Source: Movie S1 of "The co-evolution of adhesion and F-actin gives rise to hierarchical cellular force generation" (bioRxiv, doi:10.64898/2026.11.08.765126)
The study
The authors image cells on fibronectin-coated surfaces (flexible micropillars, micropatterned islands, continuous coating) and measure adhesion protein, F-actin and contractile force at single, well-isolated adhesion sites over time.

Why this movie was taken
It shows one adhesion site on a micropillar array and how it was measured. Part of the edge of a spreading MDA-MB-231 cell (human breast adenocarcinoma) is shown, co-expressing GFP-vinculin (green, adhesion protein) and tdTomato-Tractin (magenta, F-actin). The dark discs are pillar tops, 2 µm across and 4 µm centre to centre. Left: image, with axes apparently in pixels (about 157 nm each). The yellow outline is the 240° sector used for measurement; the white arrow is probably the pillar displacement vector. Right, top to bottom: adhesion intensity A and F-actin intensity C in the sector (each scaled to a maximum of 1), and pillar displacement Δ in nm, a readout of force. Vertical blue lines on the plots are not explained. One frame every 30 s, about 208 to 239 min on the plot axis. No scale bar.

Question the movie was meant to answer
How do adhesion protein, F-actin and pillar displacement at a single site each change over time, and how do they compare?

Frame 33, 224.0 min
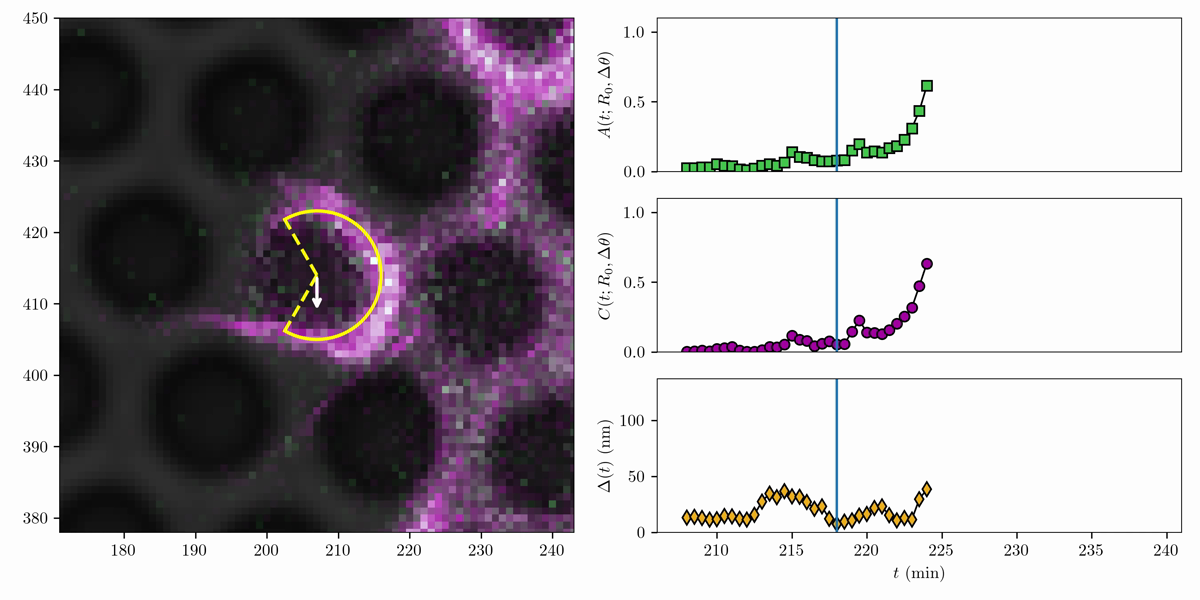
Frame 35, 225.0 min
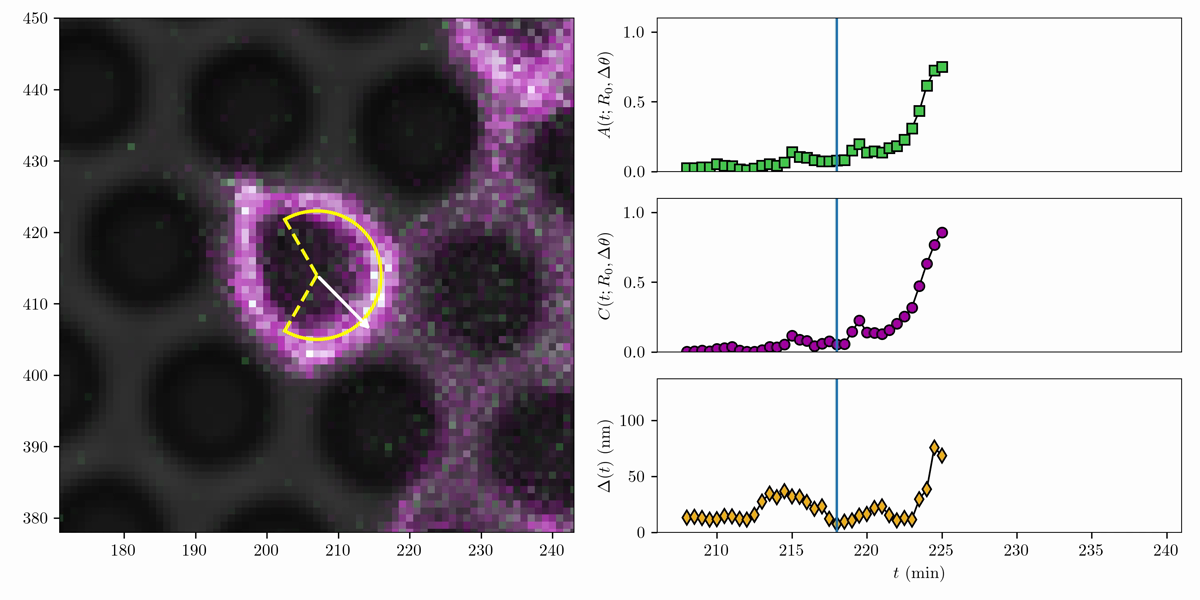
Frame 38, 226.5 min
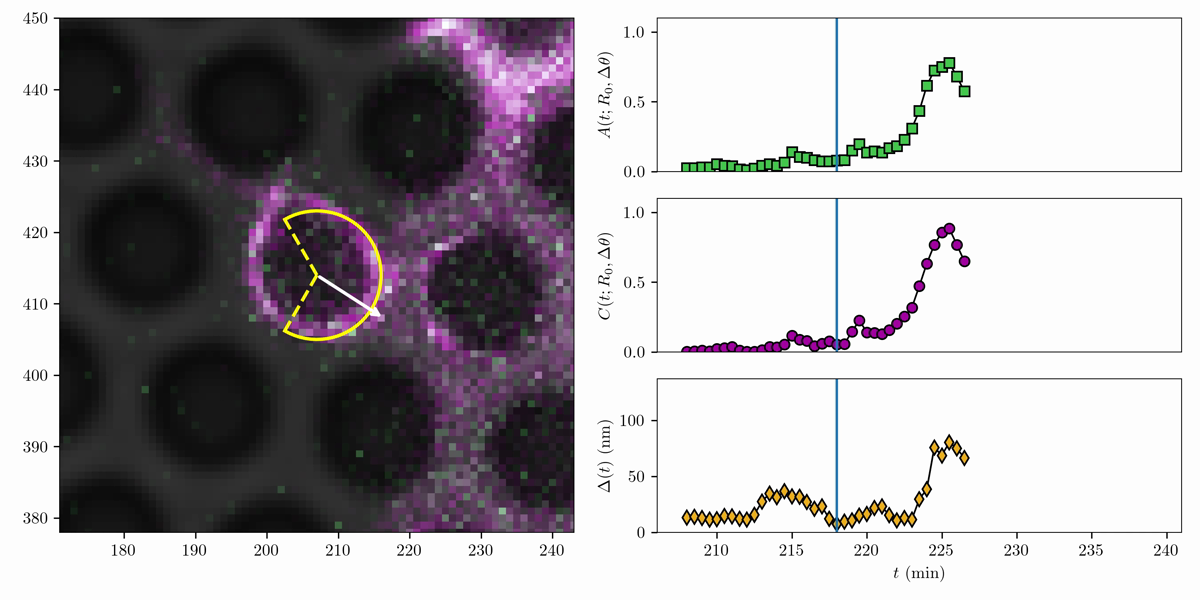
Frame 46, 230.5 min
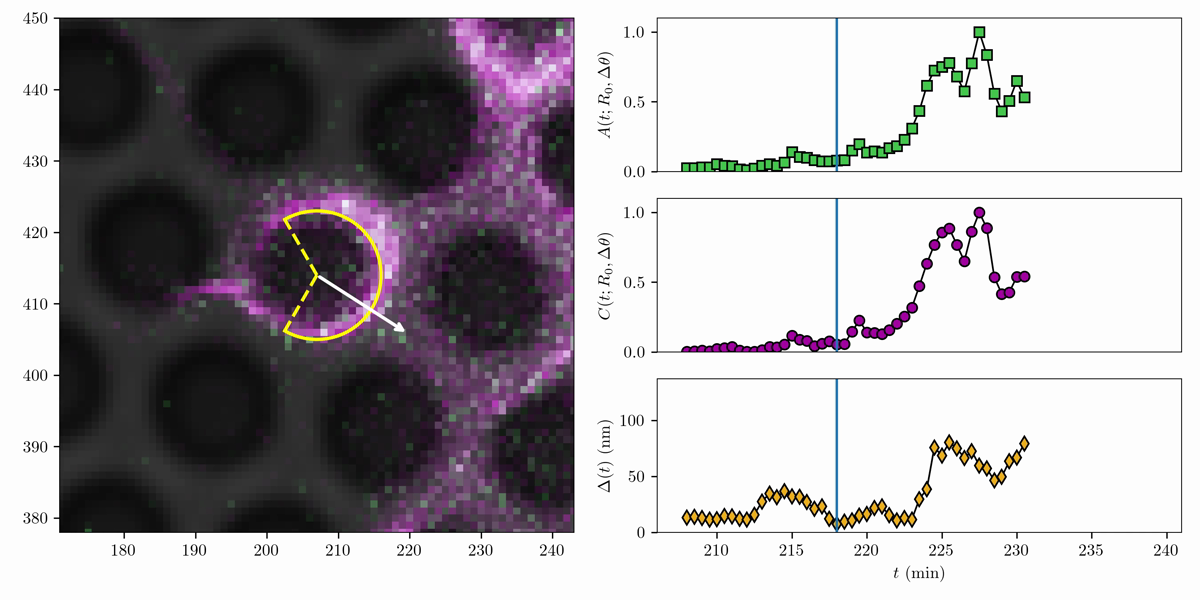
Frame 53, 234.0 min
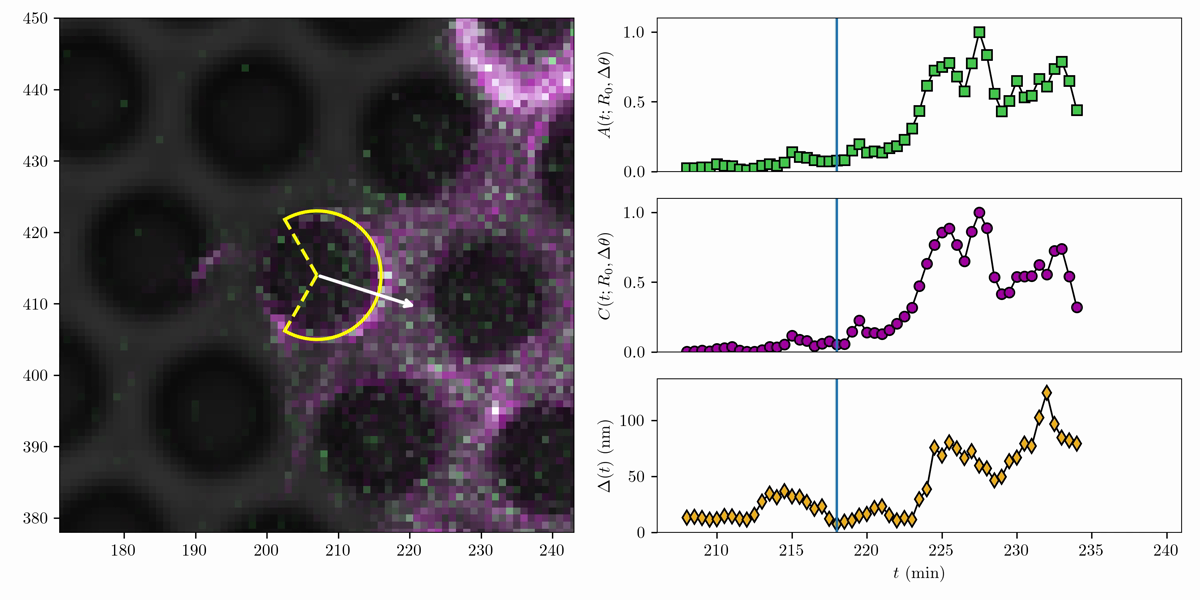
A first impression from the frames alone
The pull may have two parts: a slow single rise and fall toward the cell, and a tangential part that swings with the F-actin ring. Seen: the arrow rotates repeatedly, and not randomly. It points well off the cell axis when a dense ring encloses the pillar (about 70 degrees at 224.5, 45 at 225.0-225.5, 40-50 at 227-228, 45 at 232.5, 50 at 239). It points almost straight toward the cell when the ring is open or gone (229, 231.5, 234.5, 235, 237, 238). Splitting the plotted displacement by these by-eye angles gives an inward part of about 25 nm at 224.5, 45-60 at 225-229, 75 at 231, about 100 at 231.5, then a decline to 45 by 235 and 20-30 by 239. That is close to one load cycle, peaking about 4 min after vinculin and F-actin. The tangential part falls from about 70 nm to near zero and returns with the ring. Inference: scalar displacement mixes steady contraction with ring-linked tugs, which could explain why it follows vinculin and F-actin poorly in detail. At 239 the arrow points at a bright actin-vinculin strand in the gap, as expected for pull along a visible bundle. Asymmetric bright actin biasing the pillar tracking could mimic the tangential part.

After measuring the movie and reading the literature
Pillar pull is sideways early, inward later
On the one pillar shown, the displacement arrow is tilted well to the side during the first dense actin-vinculin ring and mostly points toward the cell afterwards, but one pillar cannot show whether one pull changed direction, two pulls are at work, or tracking is biased.

What could not be tested comes first. The movie gives one pillar, no raw coordinates and no inhibitor; the only other movie has no pillars, and my own tracking of this pillar failed. The change in arrow direction is seen; its cause is not tested.

A cell edge climbs onto a pillar, wraps it in an actin-vinculin ring and bends it. The drawn arrow is usable: its length predicts the plotted displacement to within 0.75 nm once light smoothing is allowed for. The by-eye angles are accurate. The arrow lies 30 degrees or more off the assumed inward axis in 8 of 8 frames at 224.5-228 min, and in 2 of 20 frames afterwards. Vinculin and F-actin peak at 227.5 min; the inward part peaks at 232, at 117 nm, and falls to 22 nm by 238.

The reader's pattern is partly there. While the pillar is loaded, the sideways part follows F-actin (0.69) and vinculin (0.65) and the inward part does not (0.06, 0.11). F-actin predicts the sideways part better than time does, which favours the reader.

But the difference between the two correlations is not significant (p 0.20, 0.26), and without the slow trend the sideways link falls to about 0.4 (p 0.075-0.12). After 228 min a bright distal ring no longer predicts a larger sideways pull significantly (23 vs 10 nm, p 0.34), and both parts follow F-actin equally. In 5 of 19 bright-ring frames the arrow is within 15 degrees of inward, including 231.5 and 238, which the reader counted as open or gone. The cell centre is out of view, and a -20 degree axis weakens the split.

I favour, narrowly (40%), one pull that changed direction once; two pulls (30%) and bias (25%) remain. Against bias: Methods state brightfield tracking with drift correction, and the arrow follows neither the ring's vertical asymmetry nor the brightest nearby actin. For bias: 22-34 nm straight upward with almost no adhesion at 213-216 min, and a one-frame flip at 238.5.

The paper reports magnitude only and draws the vector once. Fig. 2C already shows the late force peak; Fig. S2 shows sector choice is not the reason. The nearest opened paper describes force oscillations at single adhesions on pillars. What remains new is the direction change at one pillar. The decisive step is plotting existing x and y displacements, with the noise pillar, for all pillar events.

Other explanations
1. Two components as proposed, slow inward contraction plus ring-linked sideways tug: about 30%. For: r 0.69 vs 0.06 with C; C beats time as predictor; different peak times. Against: the difference between correlations is not significant (p 0.20, 0.26; bootstrap interval for C -0.15 to 1.11); no clear separation after 228 min; over frames 21-62 the inward part also correlates (0.49, 0.58, neither significant); with the axis at -20 degrees inward-C rises to 0.31 and late sideways-C falls to 0.31.

2. Tracking or optical bias from cell material over the pillar: about 25%. For: 22-34 nm straight up at 213-216 min with A only 0.04-0.14; a one-frame flip to -110 degrees at 238.5; steps of 17-23 nm when loaded vs 2-3 nm before contact, which could also be real. A protruding edge can alter brightfield (inference). Against: Methods track pillars in brightfield with five-pillar drift correction; the sideways part does not follow the vertical ring dipole (r about 0), nor does the angle follow the brightest outer actin (rho 0.12, p 0.51). Not closed.

3. Stage drift: about 5%. The background has sub-pixel sawtooth drift with whole-pixel resets, but loaded arrow steps are not larger at resets (median 16 vs 24 nm); arrow-drift correlation 0.24 in x, -0.25 in y.

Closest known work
Nearest opened: PMC12494029 (passages): micropillar force at single focal adhesions, force rate oscillating with about 5 min period, abolished by Y-27632. Same: time-resolved pillar force at single adhesions. Differs: passages read analyse magnitude and its rate with FAK activity, not direction against an actin ring.
PMC12642665 (opened, passages): model in which retrograde flow and stress-fibre contraction both pull on an adhesion. Same: two force sources. Differs: theory, no pillar vector in the passages read.
PMC5340160 (not available; title seen): two distinct actin networks mediate traction oscillations. Possibly closest in idea, untested.
PMC3726642 (abstract; a check returned no passage): adhesion growth persists when tension falls 75%.
PMC5394287 (abstract): anisotropic traction from constrained adhesions; cell scale.
Left as new: one pillar's direction change relative to its actin-vinculin ring. Nine searches of titles and abstracts found no such case; that is a limited search.

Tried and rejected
Tracking the target pillar in the movie's background: reference pillars agreed to about 0.07-0.11 px (11-18 nm), but the target jumped 2-3 px because of fluorescence and overlays, so it is no check of the arrow. Arrow set by actin asymmetry: no correlation. Drift resets: not supported. Plain 3- or 5-frame means as the source of the plotted curve: worse than the weighted fit. Steady rotation with time: angle vs time rho 0.66 over frames 34-61, but only 0.17 after 228 min, so a one-time change fits better. Lag of inward behind A or C: best 6.0-6.5 min in frames 34-61 but r only 0.55-0.65, range scanned, not relied on; sideways best lag 0 or -0.5 min. Frame-to-frame changes, sideways vs C or A: 0.12-0.13 only. A check stopped at its lag step and was rerun in a check.

